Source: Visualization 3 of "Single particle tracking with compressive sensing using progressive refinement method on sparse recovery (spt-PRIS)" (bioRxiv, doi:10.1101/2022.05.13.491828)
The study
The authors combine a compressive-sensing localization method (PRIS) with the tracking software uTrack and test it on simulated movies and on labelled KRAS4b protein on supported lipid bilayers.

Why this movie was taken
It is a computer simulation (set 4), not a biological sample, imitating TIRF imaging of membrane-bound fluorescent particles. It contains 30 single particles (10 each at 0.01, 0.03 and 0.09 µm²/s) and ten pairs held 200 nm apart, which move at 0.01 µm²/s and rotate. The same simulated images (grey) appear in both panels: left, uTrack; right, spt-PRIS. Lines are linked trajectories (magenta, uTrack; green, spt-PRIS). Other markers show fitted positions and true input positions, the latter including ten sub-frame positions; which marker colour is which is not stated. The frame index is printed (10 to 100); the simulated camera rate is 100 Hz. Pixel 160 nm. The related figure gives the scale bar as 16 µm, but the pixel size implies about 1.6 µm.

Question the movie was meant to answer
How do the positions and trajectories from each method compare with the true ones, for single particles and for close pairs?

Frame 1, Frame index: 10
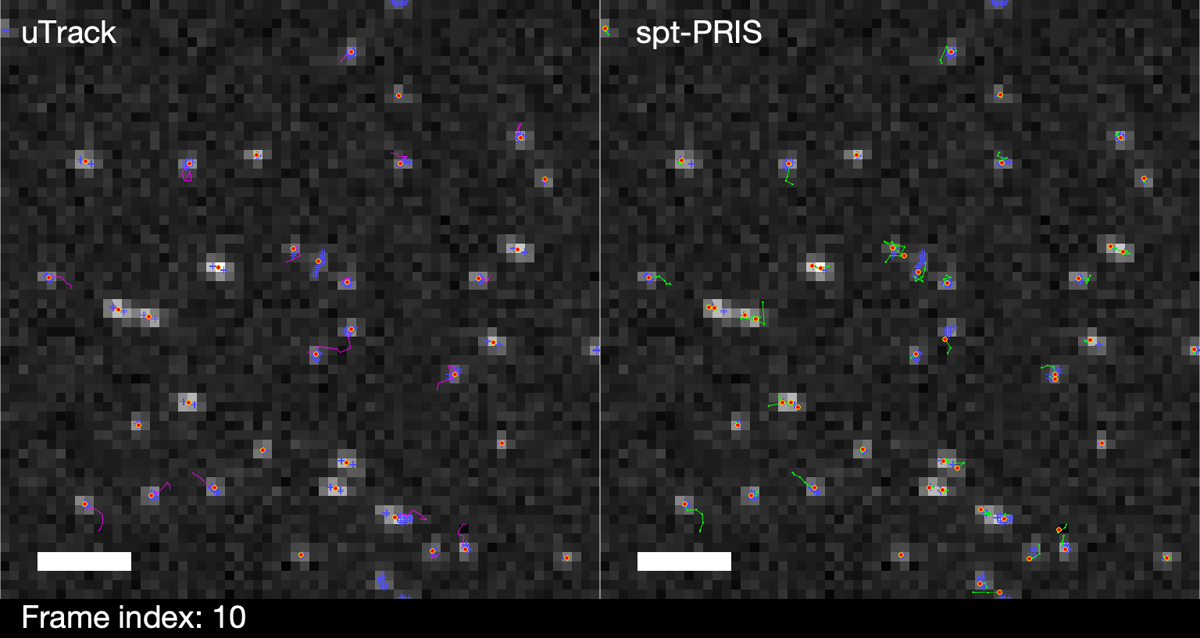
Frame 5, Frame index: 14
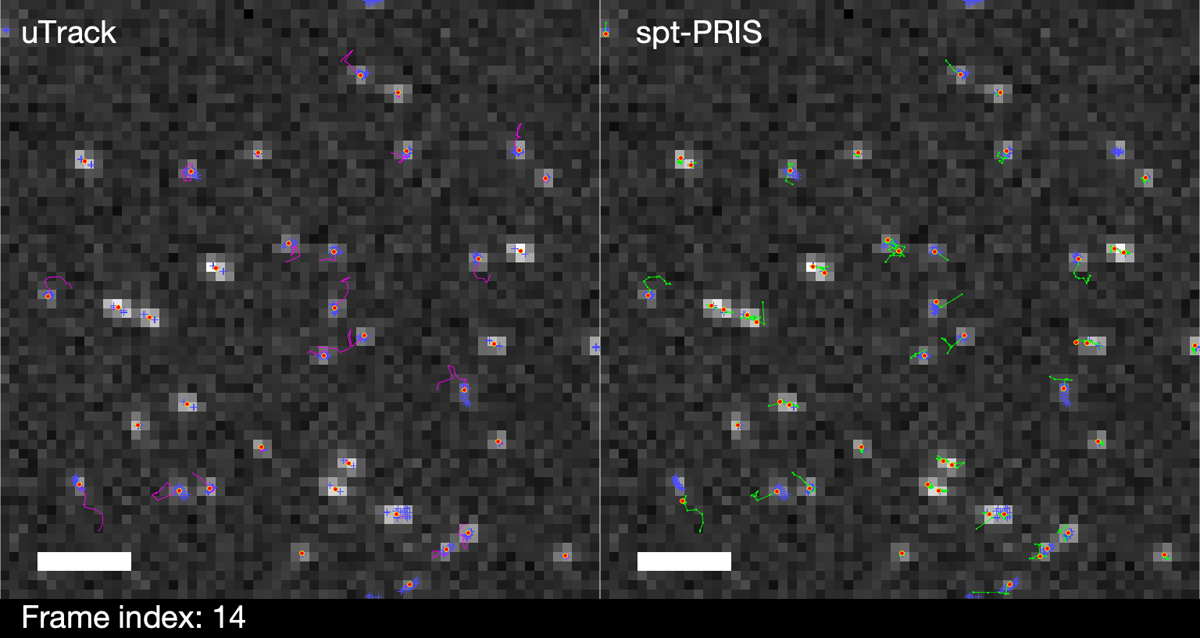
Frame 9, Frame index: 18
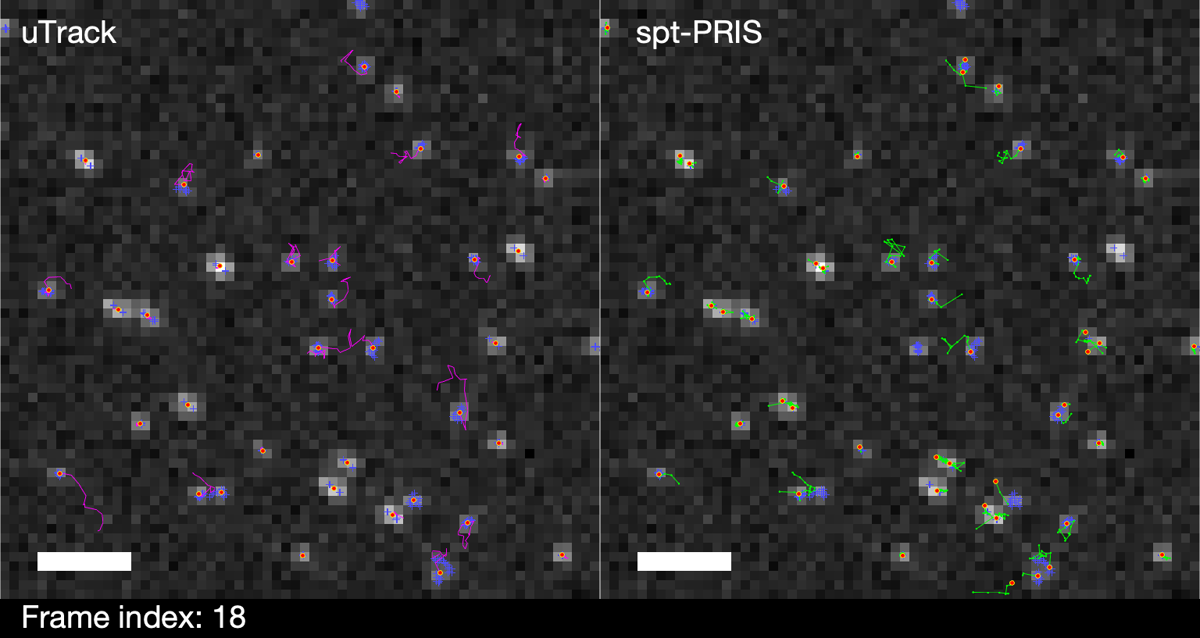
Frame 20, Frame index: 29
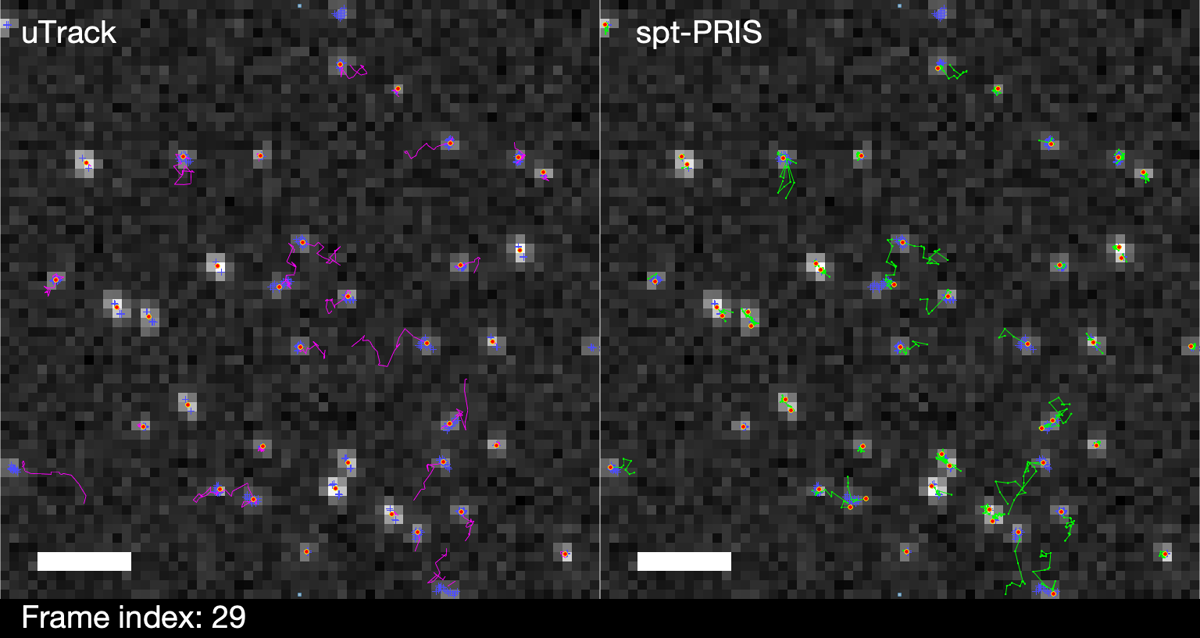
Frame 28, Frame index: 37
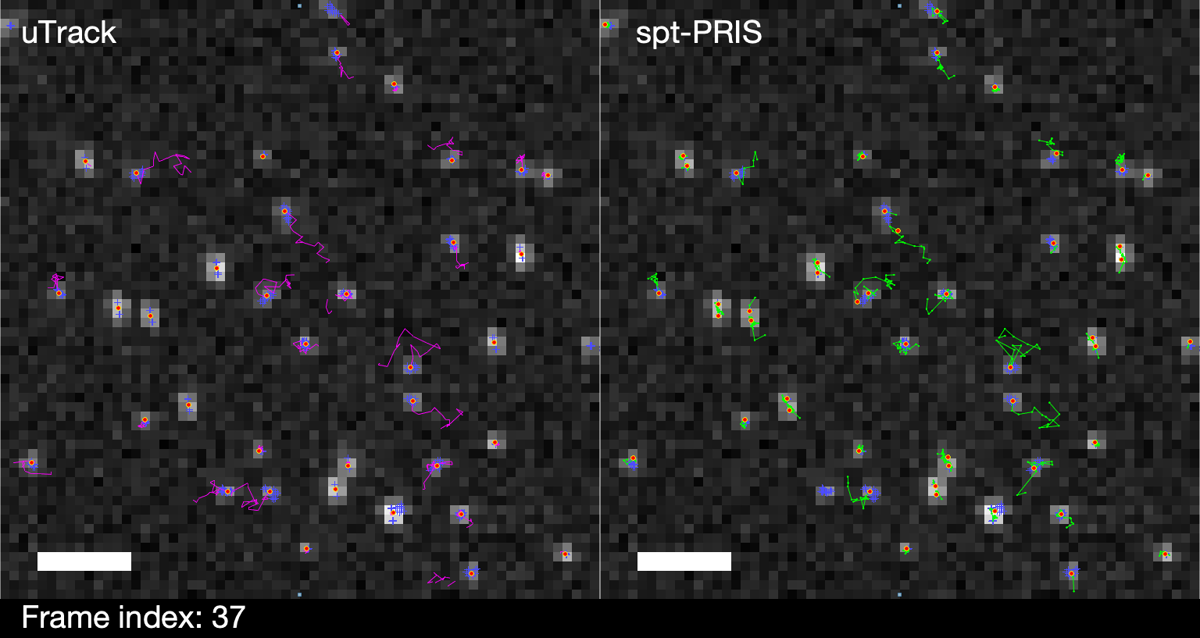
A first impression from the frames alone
The mobile classes move about nine times faster than assigned, and their values land on the next steps of the same threefold series. My notes measured about 0.8 and 0.28 µm²/s from the true positions of the two mobile groups, while slow singles stay near 0.01 µm²/s. A wrong pixel size or frame time would rescale every class equally, so it cannot explain this. The assigned values rise threefold (0.01, 0.03, 0.09). The measured mobile values sit close to the next two steps (0.27 and 0.81), which suggests (inference) that the movie was made with a different parameter set or that a factor of three in step length was applied only to the mobile classes. This matters because faster motion increases blur within each exposure, so the methods may have been tested under harder conditions than stated.

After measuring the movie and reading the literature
Simulated particles move tenfold faster than stated
In a simulated test movie for particle-tracking software, two of the three single-particle speed classes diffuse about nine to ten times faster than the paper states, while the slowest class is close to its stated value.

This movie is a simulated test of tracking software, so the question is whether particles move as the text says. The input file was not available, so the check rests on drawn true positions and on the image itself.

The Fig. 6 legend identifies the blue crosses as true positions, ten per frame. I pooled them from both panels, linked their centroids and scaled by the 160 nm pixel. Singles fall into three groups. The slow group diffuses at about 0.013 µm²/s, near the stated 0.01. The middle group gives 0.29-0.30, where the text has 0.03, and the fast group about 0.8, where it has 0.09. All 10 middle tracks and all 21 fast pieces exceed 0.09; none of 12 slow pieces does. Two fast pieces are as low as 0.27-0.29.

Cloud width within one exposure is a second clock. It fits 0.27-0.30 and 0.81-0.90 and excludes 0.03 and 0.09. This agreement was the first reader's own test and points to the diffusion input, not timing. Camera pixels without markers give 0.30-0.32 and 0.88-0.96. Visualization 2 returns 0.50 for a stated 0.5, so the error is not in my method.

The observation is confirmed for singles. Its inclusion of pair centres is wrong: in 10 of 10 pairs they move too little for 0.01, and about 0.001 fits. The idea that values continue the threefold series is not established; 0.27/0.81 and tenfold 0.30/0.90 both fit.

The pairs also do not rotate as described. The text gives diffusion of 1 degree rms per frame. All 10 turn together, about 2.2 degrees per frame at constant speed. Fig. 6 shows the shared tilt without comment.

The passages and figures read report none of this, nor did literature searches. The nearest papers opened, PMC3667770 and PMC10902389, do not bear on the mismatch.

What caused it is untested: a misprint, another input file or a scaling slip would look alike here. The consequence is also inference. Mobile singles are blurred more than stated, while nearly fixed pairs turning in phase should be easier to link, and give little variety of orientation in any one frame. The paper draws only a visual comparison from set 4, and I found no evidence about its other sets beyond the correct speed in set 3. This is a reproducibility point about one benchmark movie in a preprint, not a biological result.

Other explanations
1. Wrong pixel size or frame time: excluded for this pattern, as it scales all classes together; slow singles stay near 0.01. <0.01.
2. Mismatch between sub-frame and frame clocks: excluded for the mobile classes, since cloud width and between-frame MSD agree. A class-specific factor of ten per 1-ms step (ten sub-frames) remains possible as a mechanism of the best explanation; 0.3, untested.
3. Marker raster, dot occlusion or linking error: rendered walks recover input D within about 5% in the middle and fast range; marker-free pixels agree. Not tenfold; 0.02.
4. Factor of three in step length for mobile classes only: equals 0.27/0.81; not separable from tenfold; 0.2-0.3.

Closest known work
PMC3667770 (opened, one passage by keyword): Monte Carlo comparison of MSD and jump-distance analysis. Same: simulated tracks used to test analysis. Differs: does not concern this benchmark.
PMC10902389 (opened, passages by keyword): three KRAS4b diffusion states on bilayers, intermediate 0.66 and slow 0.18 µm²/s. Same: tenths of µm²/s, the range the mobile simulated classes occupy. Differs: experiment.
PMC12632838 (not opened; abstract): motion blur is severe above 1 µm²/s at millisecond exposure.
What is left as new is only the mismatch between this movie and its stated inputs. PMC searches found no published version or erratum.

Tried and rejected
Fourier analysis of cross spacing to tell 0.27 from 0.30 and 0.81 from 0.90: pixel rounding dominates. Locked-phase D in Visualization 2: crosses merge, no steps; an earlier run crashed on the scale bar. Component tracks of pair members gave merge jumps; replaced by two-cross fits. Marker-free pair orientation showed in-phase turning for four of seven pairs; the other three were spoiled, I think by bright neighbours. Marker-free slow-single D (0.025) is noise-limited, with 3 of 8 tracks unusable.

